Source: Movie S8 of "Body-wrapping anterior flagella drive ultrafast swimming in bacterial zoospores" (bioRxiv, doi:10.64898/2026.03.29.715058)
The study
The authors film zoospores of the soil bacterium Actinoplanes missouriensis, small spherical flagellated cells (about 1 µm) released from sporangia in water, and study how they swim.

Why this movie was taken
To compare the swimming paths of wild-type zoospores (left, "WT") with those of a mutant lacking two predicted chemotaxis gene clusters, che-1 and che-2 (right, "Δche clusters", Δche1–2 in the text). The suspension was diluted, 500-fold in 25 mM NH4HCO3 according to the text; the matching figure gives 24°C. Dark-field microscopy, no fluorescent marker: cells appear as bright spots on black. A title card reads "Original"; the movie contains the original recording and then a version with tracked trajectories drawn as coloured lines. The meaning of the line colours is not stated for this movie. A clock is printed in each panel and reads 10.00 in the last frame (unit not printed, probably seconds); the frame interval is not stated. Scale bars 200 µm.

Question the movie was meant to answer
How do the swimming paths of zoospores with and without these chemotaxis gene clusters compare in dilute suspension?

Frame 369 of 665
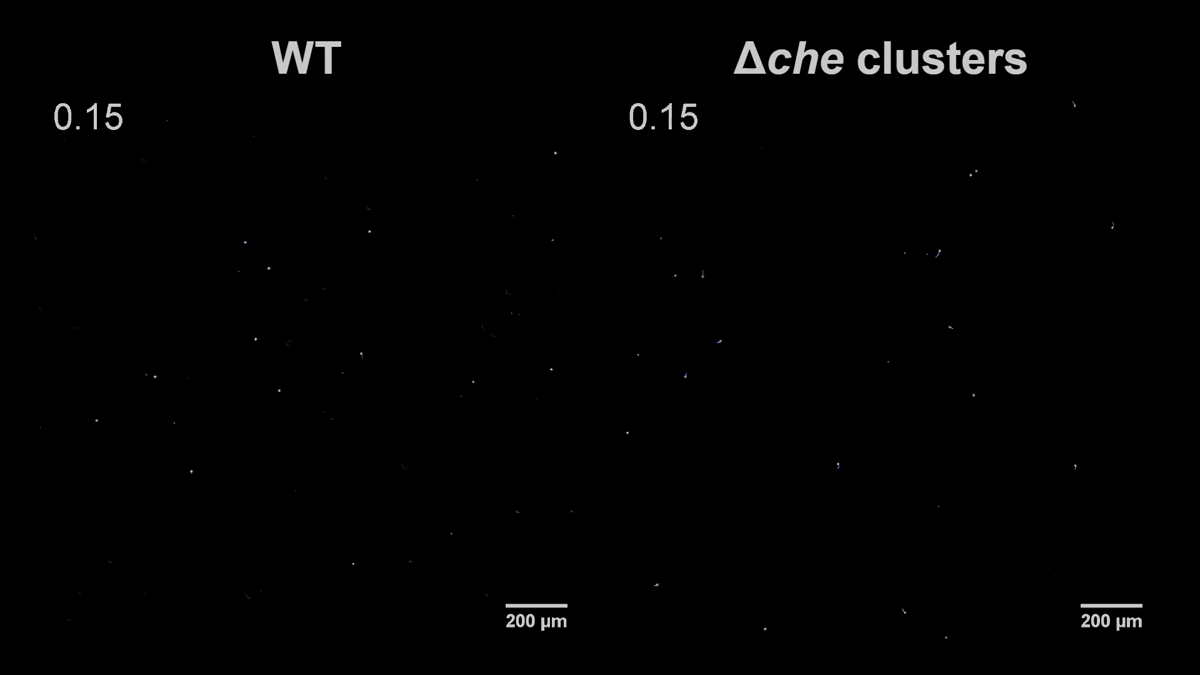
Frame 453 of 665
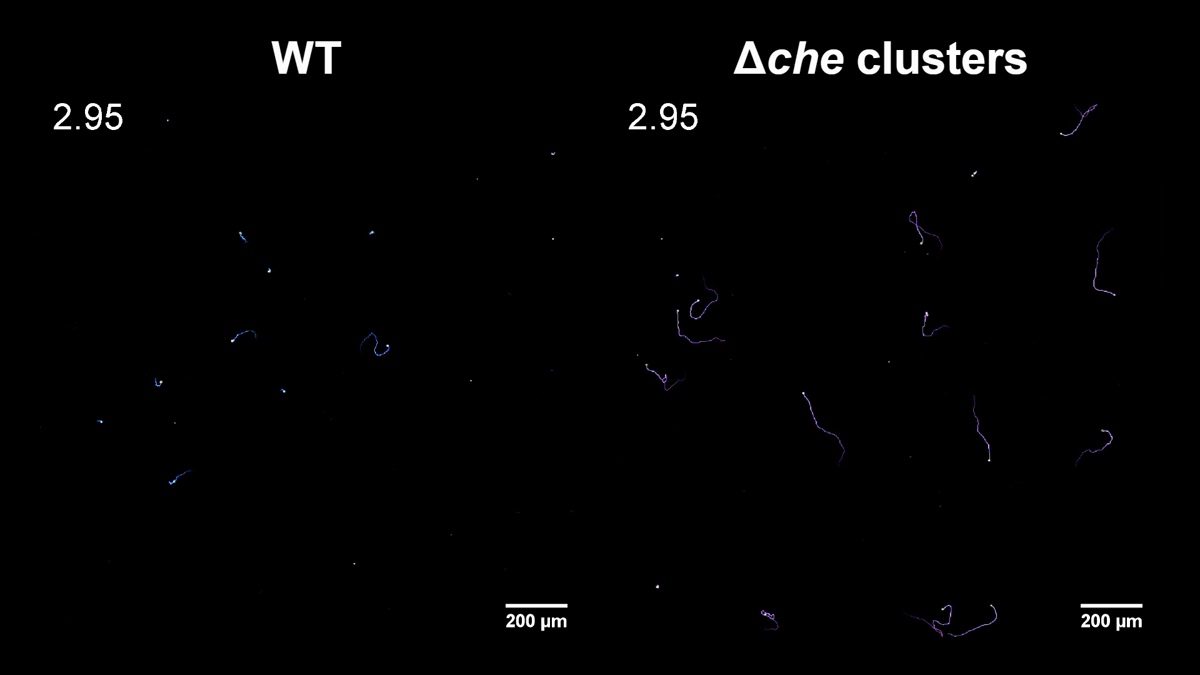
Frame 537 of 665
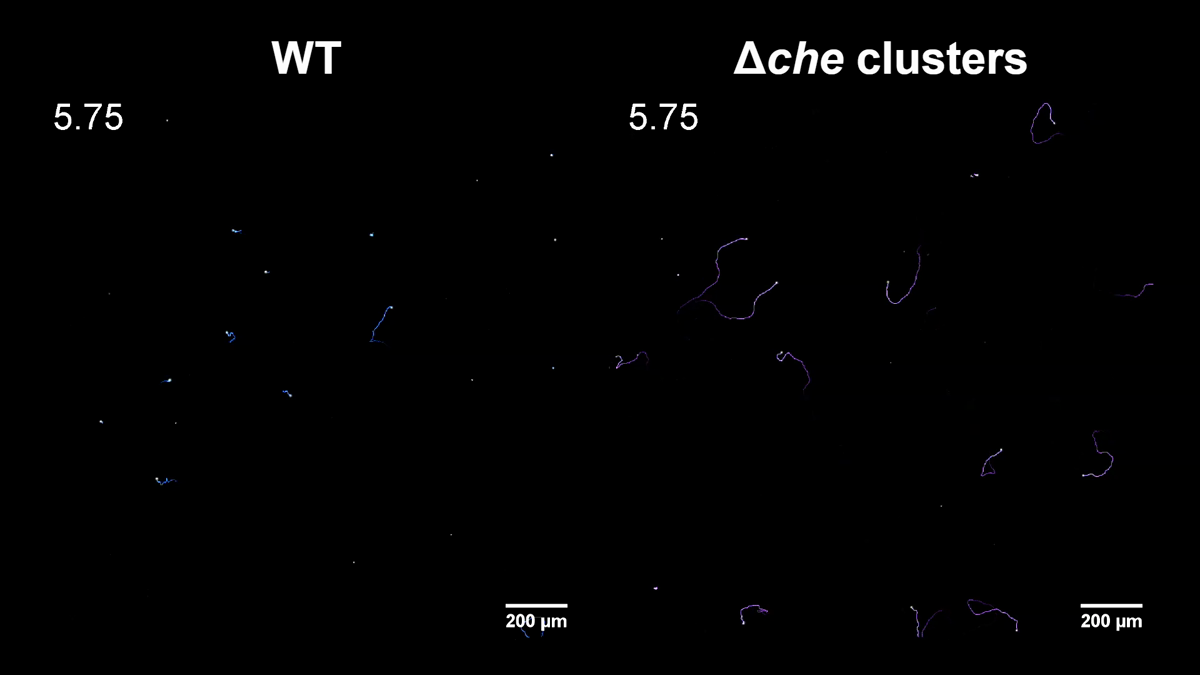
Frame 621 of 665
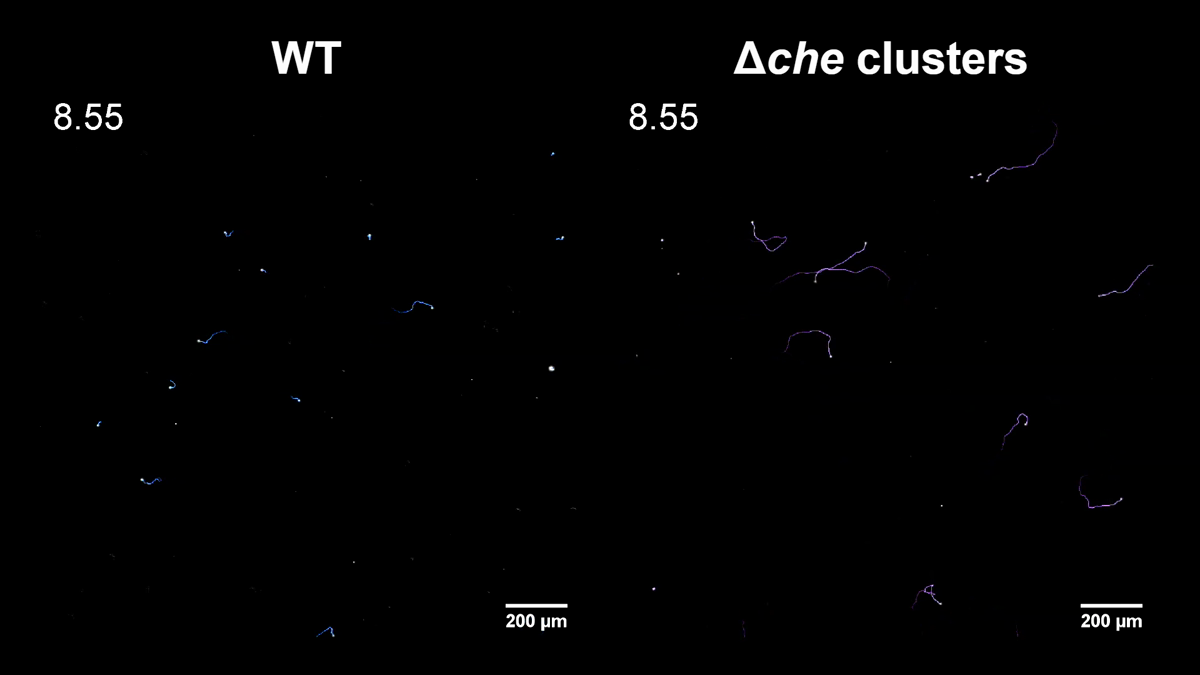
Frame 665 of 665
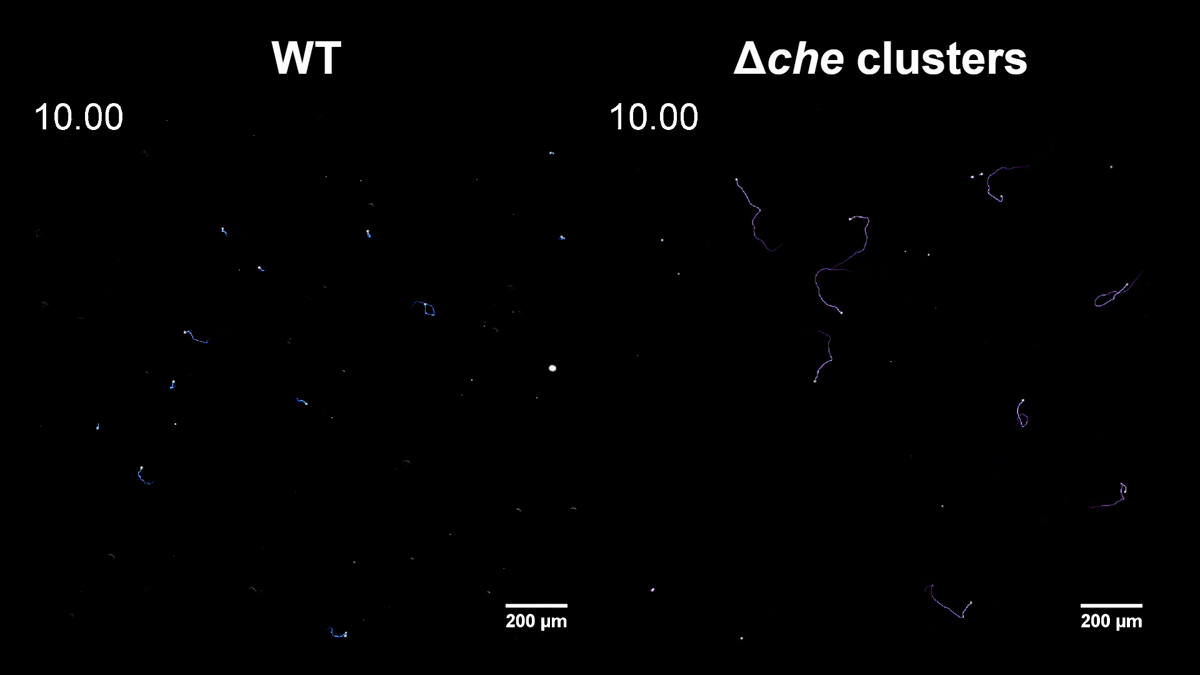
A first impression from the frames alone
Sharp turns occur about equally often per second in both strains despite very different speeds. Seen and measured in the earlier notes: turns of more than 60 degrees come at about 0.35 per second in both strains, but about 1.2 per 100 µm in the wild type and 0.4 in the mutant. Inference: the straighter mutant paths may come from faster swimming with an unchanged turn clock, so the clusters might influence speed more than turning in uniform buffer. The turn clock could then be intrinsic to the motor, physical, or run by other genes. A simple E. coli-like model, in which losing Che abolishes tumbles, does not predict this. The sample is only 7 wild-type and 21 mutant tracks from one field each.

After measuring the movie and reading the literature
Mutant's straighter swimming may just be faster swimming
In one movie, 5 normal and 19 mutant tracks of fast-swimming spores lost their heading about equally fast in time, near the rate expected for a one-micrometre ball jostled by water molecules, so the mutant's straighter-looking paths could come from its higher speed; the cause is untested and the authors' larger count disagrees.

Zoospores of Actinoplanes missouriensis are flagellated spheres about 1.1 µm across. The preprint reports that wild-type spores in dilute buffer turn sharply while spores lacking che-1 and che-2 swim straighter, and reads this as chemotaxis-dependent steering. The first reader noticed near-equal turning per second.

What is seen. I re-tracked the unannotated recording and recovered the authors' paths. In 5 wild-type and 19 mutant tracks faster than 20 µm/s, turns beyond 60° came at 0.80 versus 0.66, 0.70 versus 0.57, or 0.57 versus 0.52 per second under three criteria, while per distance the wild type turned over twice as often. Heading correlation overlaps in time (0.41 and 0.46 at 0.53 s) but not at 40 µm of path (0.33 and 0.64). Shrinking the mutant tracks leaves their count unchanged, so differing speed does not create the similarity. Equality is not exact: the wild type is slightly ahead in 14 of 15 settings, up to twofold is allowed, and some 5 s window counts give 0.67 versus 0.38.

What is untested. The cause cannot be settled from these movies, because none changes viscosity or shows non-motile spores rotating. Thermal rotation of a sphere of radius 0.5-0.6 µm should give 1.43-0.83 rad²/s; swimmers without tumbles fit at 1.06 (wild type) and 0.89 (mutant), and reproduce large-angle tails and waiting times. I judge this the likelier main cause in this field. Weaker diffusion plus tumbles in both strains fits about as well.

What speaks against it. The source plots the same quantity with 60 cells per strain and finds about 0.30 versus 0.07 per second. Movie S3, with short tracks, shows faster heading loss in the wild type. Movie S2 gives a similar time scale overall, but its fitted diffusion is lower than expected at 30°C and its speed classes differ, so a single clock across speeds is not established.

The published example panel offers a possible reconciliation: visible wild-type marks sit on cells that hardly move, while some bends in travelling cells of both strains are unmarked. Whether slow cells drive the published excess is inference.

Brownian limits on heading are established, and another fast spherical bacterium turns actively. What is left as new is applying that null to this mutant: one field per strain is consistent with it. Tracking many fast cells in replicate fields, and raising viscosity, would decide.

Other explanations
1. Active che-dependent turning in WT, as the authors hold (about 20% as a substantial contributor). For: Fig. 4c, ~0.30 vs ~0.07/s, 60 cells each; S3 heading correlation lower in WT at every lag, 0.85 to 0.37 vs 0.90 to 0.51 between 0.1 and 0.53 s, at similar median speeds of 45 and 39 µm/s (113 and 94 short tracks, no error estimate); small WT excess in 14 of 15 settings here. Against: overlapping heading decay, no tumbles needed to reproduce the data. A 1.3- to 2-fold WT excess is not excluded.
2. Active che-independent turning in both strains (motor switching, che-3): about 20%. D = 0.5 plus 0.6 tumbles/s also fits. Millisecond flagellar imaging or a viscosity test would separate it.
3. Detection artefact hiding mutant turns: largely excluded above 20 µm/s by the shrink control. Slow cells do score turns, with strong dependence on the filter.
4. Surface circling: net rotation has mixed sign, mostly <1.5 rad/s; a few tracks reach 2.3-2.8. Not a general cause.

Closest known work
Nearest opened: PMC7478972 (passages): haloarchaea; states the Brownian heading time 1/(2Dr) and measures it by direction correlation. Same principle and method; differs in slow archaea without a che mutant. PMC7010408 (passages): spherical magnetotactic coccus, >500 µm/s, with active reorientations within 5 ms; similar shape and speed, opposite cause. PMC3917375 (passages): E. coli tumbles set by CheY-P and flagellar switching. Abstracts only: PMC3329434 (tumbles as active rotational diffusion), PMC5677366 (CheY-like proteins tuning the Caulobacter motor). Left as new: applying the Brownian null to che-mutant Actinoplanes zoospores, and the per-time against per-distance comparison. I found neither in the searches; the che-mutant paper the source cites was not found there.

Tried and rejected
Reproducing Fig. 4c: one strongly smoothed, short-lag criterion gave the mutant 0.07/s and WT 0.13-0.20 by speed class, a twofold to threefold WT excess; the authors' recipe is unknown. S3 as a second strain comparison: median tracks ~0.5 s, no bootstrap, so reported only as leaning against. WT cells at 10-20 µm/s (3 tracks): 0.15-1.12/s depending on filter, not used for the main claim. S7: too crowded. Clock unit: measured speeds are near Fig. 4b, so seconds (inference).

